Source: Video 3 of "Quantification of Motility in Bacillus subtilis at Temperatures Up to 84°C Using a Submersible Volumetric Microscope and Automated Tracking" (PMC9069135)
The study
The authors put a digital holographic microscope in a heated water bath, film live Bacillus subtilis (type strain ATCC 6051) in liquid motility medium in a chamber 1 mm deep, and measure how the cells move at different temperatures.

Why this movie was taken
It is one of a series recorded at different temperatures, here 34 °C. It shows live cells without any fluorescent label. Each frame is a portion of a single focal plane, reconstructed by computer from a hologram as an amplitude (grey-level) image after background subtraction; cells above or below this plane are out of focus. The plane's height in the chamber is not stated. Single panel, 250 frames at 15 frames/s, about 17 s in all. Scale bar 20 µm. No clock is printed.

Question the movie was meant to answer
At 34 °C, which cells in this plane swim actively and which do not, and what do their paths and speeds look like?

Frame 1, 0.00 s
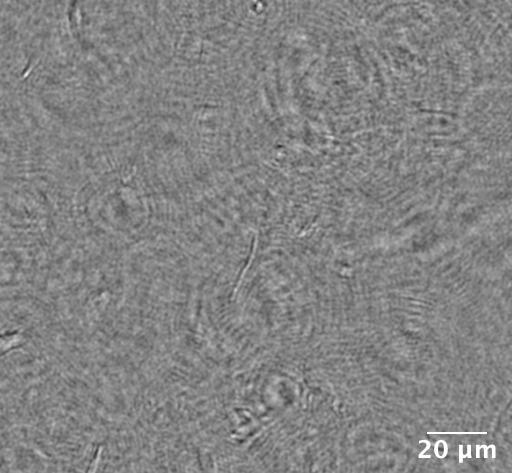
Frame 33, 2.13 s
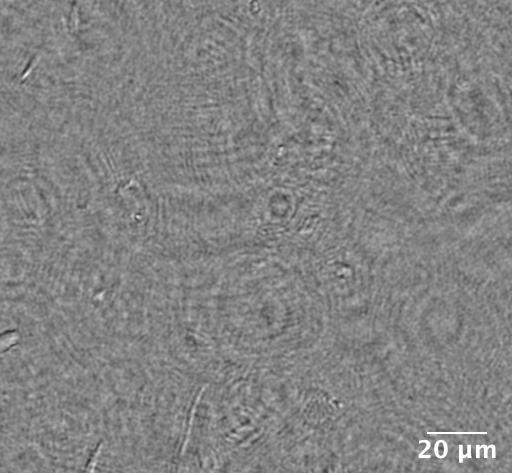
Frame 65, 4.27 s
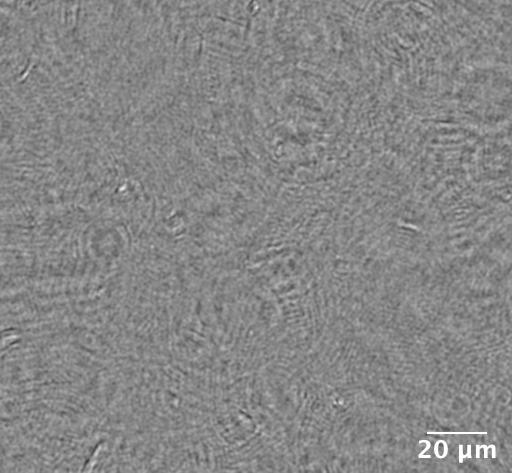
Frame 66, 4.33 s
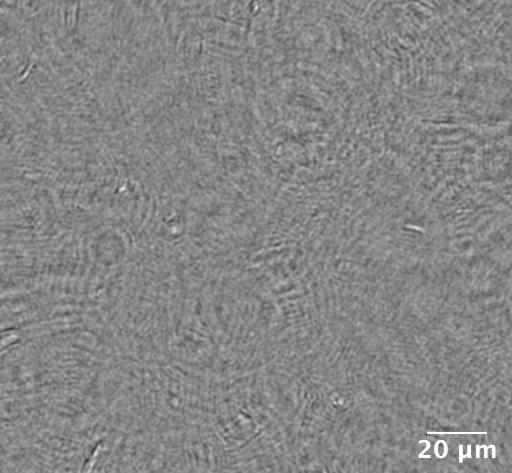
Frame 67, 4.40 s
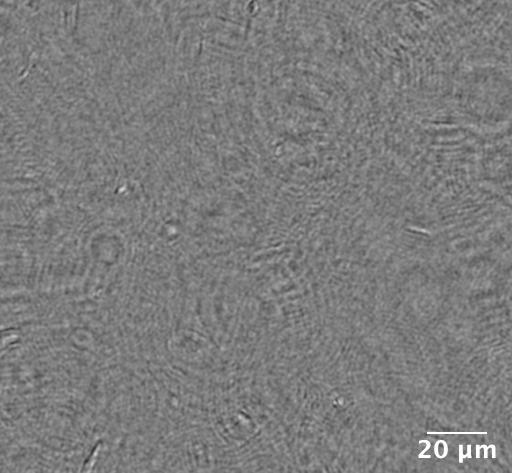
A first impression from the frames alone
A swimmer's sideways course reverses just as it reaches focus, so the apparent crossing of the plane may be a touch-and-turn. The notes read the shrinking then widening ring as one steady passage through the plane. The ring centres suggest otherwise. From 0 to about 2.3 s the centre creeps right and slightly down, about 6-7 µm in all (near 3 µm/s). From about 2.3 to 4.3 s it moves left and down by about 15 µm (near 8 µm/s). The reversal coincides with best focus. A straight oblique run would keep its sideways direction. Inference: the cell may have reoriented there, or met a surface near this plane and swum back to the side it came from, since a ring shrinks and widens in either case. A wobbling body or an asymmetric ring could also shift the apparent centre.

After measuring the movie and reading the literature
Swimmer passes through focus, turning only slightly
One Bacillus subtilis cell does reverse its sideways drift shortly after coming into focus, but its ring pattern flips from dark-centred to bright-centred, so it swam on through the plane at about 26 µm/s with a heading change of about 20 degrees and did not bounce.

A swimmer's ring shrinks to a spot and widens again, and the first reader saw its sideways drift reverse. That is real, in the one cell studied. The centre moves about 6.5 µm right and 2.3 µm down to frame 38, then 12 µm left and 8.5 µm further down by frame 64; a bent path fits more than twenty times better than a straight one. Fixed objects do not jump.

The proposed touch-and-turn fails. The raw holograms are not public here, so depth had to be inferred from one plane. A bacterium mainly delays light, and such an object is dark-centred on one side of focus and bright-centred on the other (computed). This cell is dark-centred to frame 28 and bright-centred from frame 36. With neither side favoured, 28 of 28 early frames fit one side and 40 of 40 later frames the other, for all five optical phases tried. A cell that turned back would have kept its contrast. Fitted depth runs from about -56 to +76 µm at 26 µm/s, and a blind detector links it as one object.

The test was checked with planted cells. At matching image quality, straight paths, 20-degree turns and bounces were each recognised 12 of 12 times; at poorer quality 2 of 36 angles were wrong. One control counts against fine depth: fixed objects near focus flip sign within about 15 µm. The claim therefore rests on depths beyond 20 µm on each side, and the pace during frames 29-39 is not known.

The reversal is thus a projection effect. The cell swims almost along the viewing axis, so its sideways motion, 2 and later 7-12 µm/s, is a small part of its speed. A heading change of 20-23 degrees reverses it. The turn falls 0.3-0.4 s after the crossing, so 'reoriented near there' holds and 'met a surface and swam back' does not.

The cause is untested. A shallow tumble fits the sharp break; curved or helical swimming fits the later drift. A tilted rod could give the one-frame step, less easily the lasting change.

The source paper reports turning swimmers and 23 ± 6 µm/s at 34 °C, from 2D projections only; its figures and supplement do not show this cell in depth. Taute et al. describe this projection ambiguity, and shallow tumbles are ordinary in E. coli. What remains new is one cell's depth track. It is a caution: a 2D track would score this swimmer at 2-12 µm/s (inference). None of three other movies offered a comparable crossing.

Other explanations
(a) Touch-and-turn at a surface. For: sideways reversal; fixed cell in focus nearby; a slower stretch in f34-39. Against: opposite contrast at |z|>20 µm on the two sides, 28/28 and 40/40 frames; planted bounces recovered as bounces 12 of 12. 2%. (b) Two cells, one arriving and one leaving. For: gap f29-33. Against: position and axial speed match across the gap (25.6 and 25.8 µm/s), one blind link. 2%. (c) Optical shift from tilted rod, lens tilt or asymmetric ring. For: image elongated at f40-44, one-frame 1.8 µm step. Against: constant tilt gives an offset linear in depth, not a V; slopes are the same for narrow and wide templates. 10-13% as the whole cause. (d) Given a real turn: shallow tumble (about 50%) or curved/helical/wobbling swimming (about 35%); sharp break favours the first, later change of heading and steps of 1.3-1.8 µm at f65, f76, f78 favour the second. Not separated. (e) Flow: fixed cells do not test it, and no free particle at that depth was followed; speed matches swimming. 3%.

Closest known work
PMC4659942 (opened), Taute et al. 2015, nearest: same in obtaining 3D bacterial tracks by matching diffraction patterns to a library, with B. subtilis run-tumble included, and in stating that motion perpendicular to the plane is invisible and turn size ambiguous in projection. Differs: phase contrast with deliberate aberration; turn angles (mean 57 degrees) for E. coli. PMC8291660 (opened): E. coli tumbles average about 57-68 degrees, SD 29-42, skewed to small angles, so 20 is ordinary there; no B. subtilis distribution was found. PMC11051601 (opened): depth from hologram pattern size. PMC5435708 (not opened, abstract): longer E. coli turn less. PMC9069135 (source, opened): same movie, 2D only. Left as new: only the depth track of this one cell.

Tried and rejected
Results against or uninformative: fixed near-focus objects used as depth controls changed sign (compact cell from -15 to +9 µm; another from -9 to +6 µm), a third drifted from +24 to +12 µm, so depth near focus is not reliable. A check gave wrong or tied signs at f29-33 and one outlier at f5. At low injected contrast (correlation 0.23-0.28) all three path types were recovered badly; at too high contrast the test was too easy; at 0.46, 2 of 36 turns were wrong. Axial speed depends on template: 28.9 then 23 µm/s for the narrow one, 23-27 over phases; uncertainty about ±3 µm/s. The 44 °C cell that seems to approach and leave with the same bright centre could not be tracked finely (correlation 0.1-0.3) and the link may join two cells; not used. So no real bounce serves as positive control, only planted ones. Filament registration was dominated by fixed background; not used.

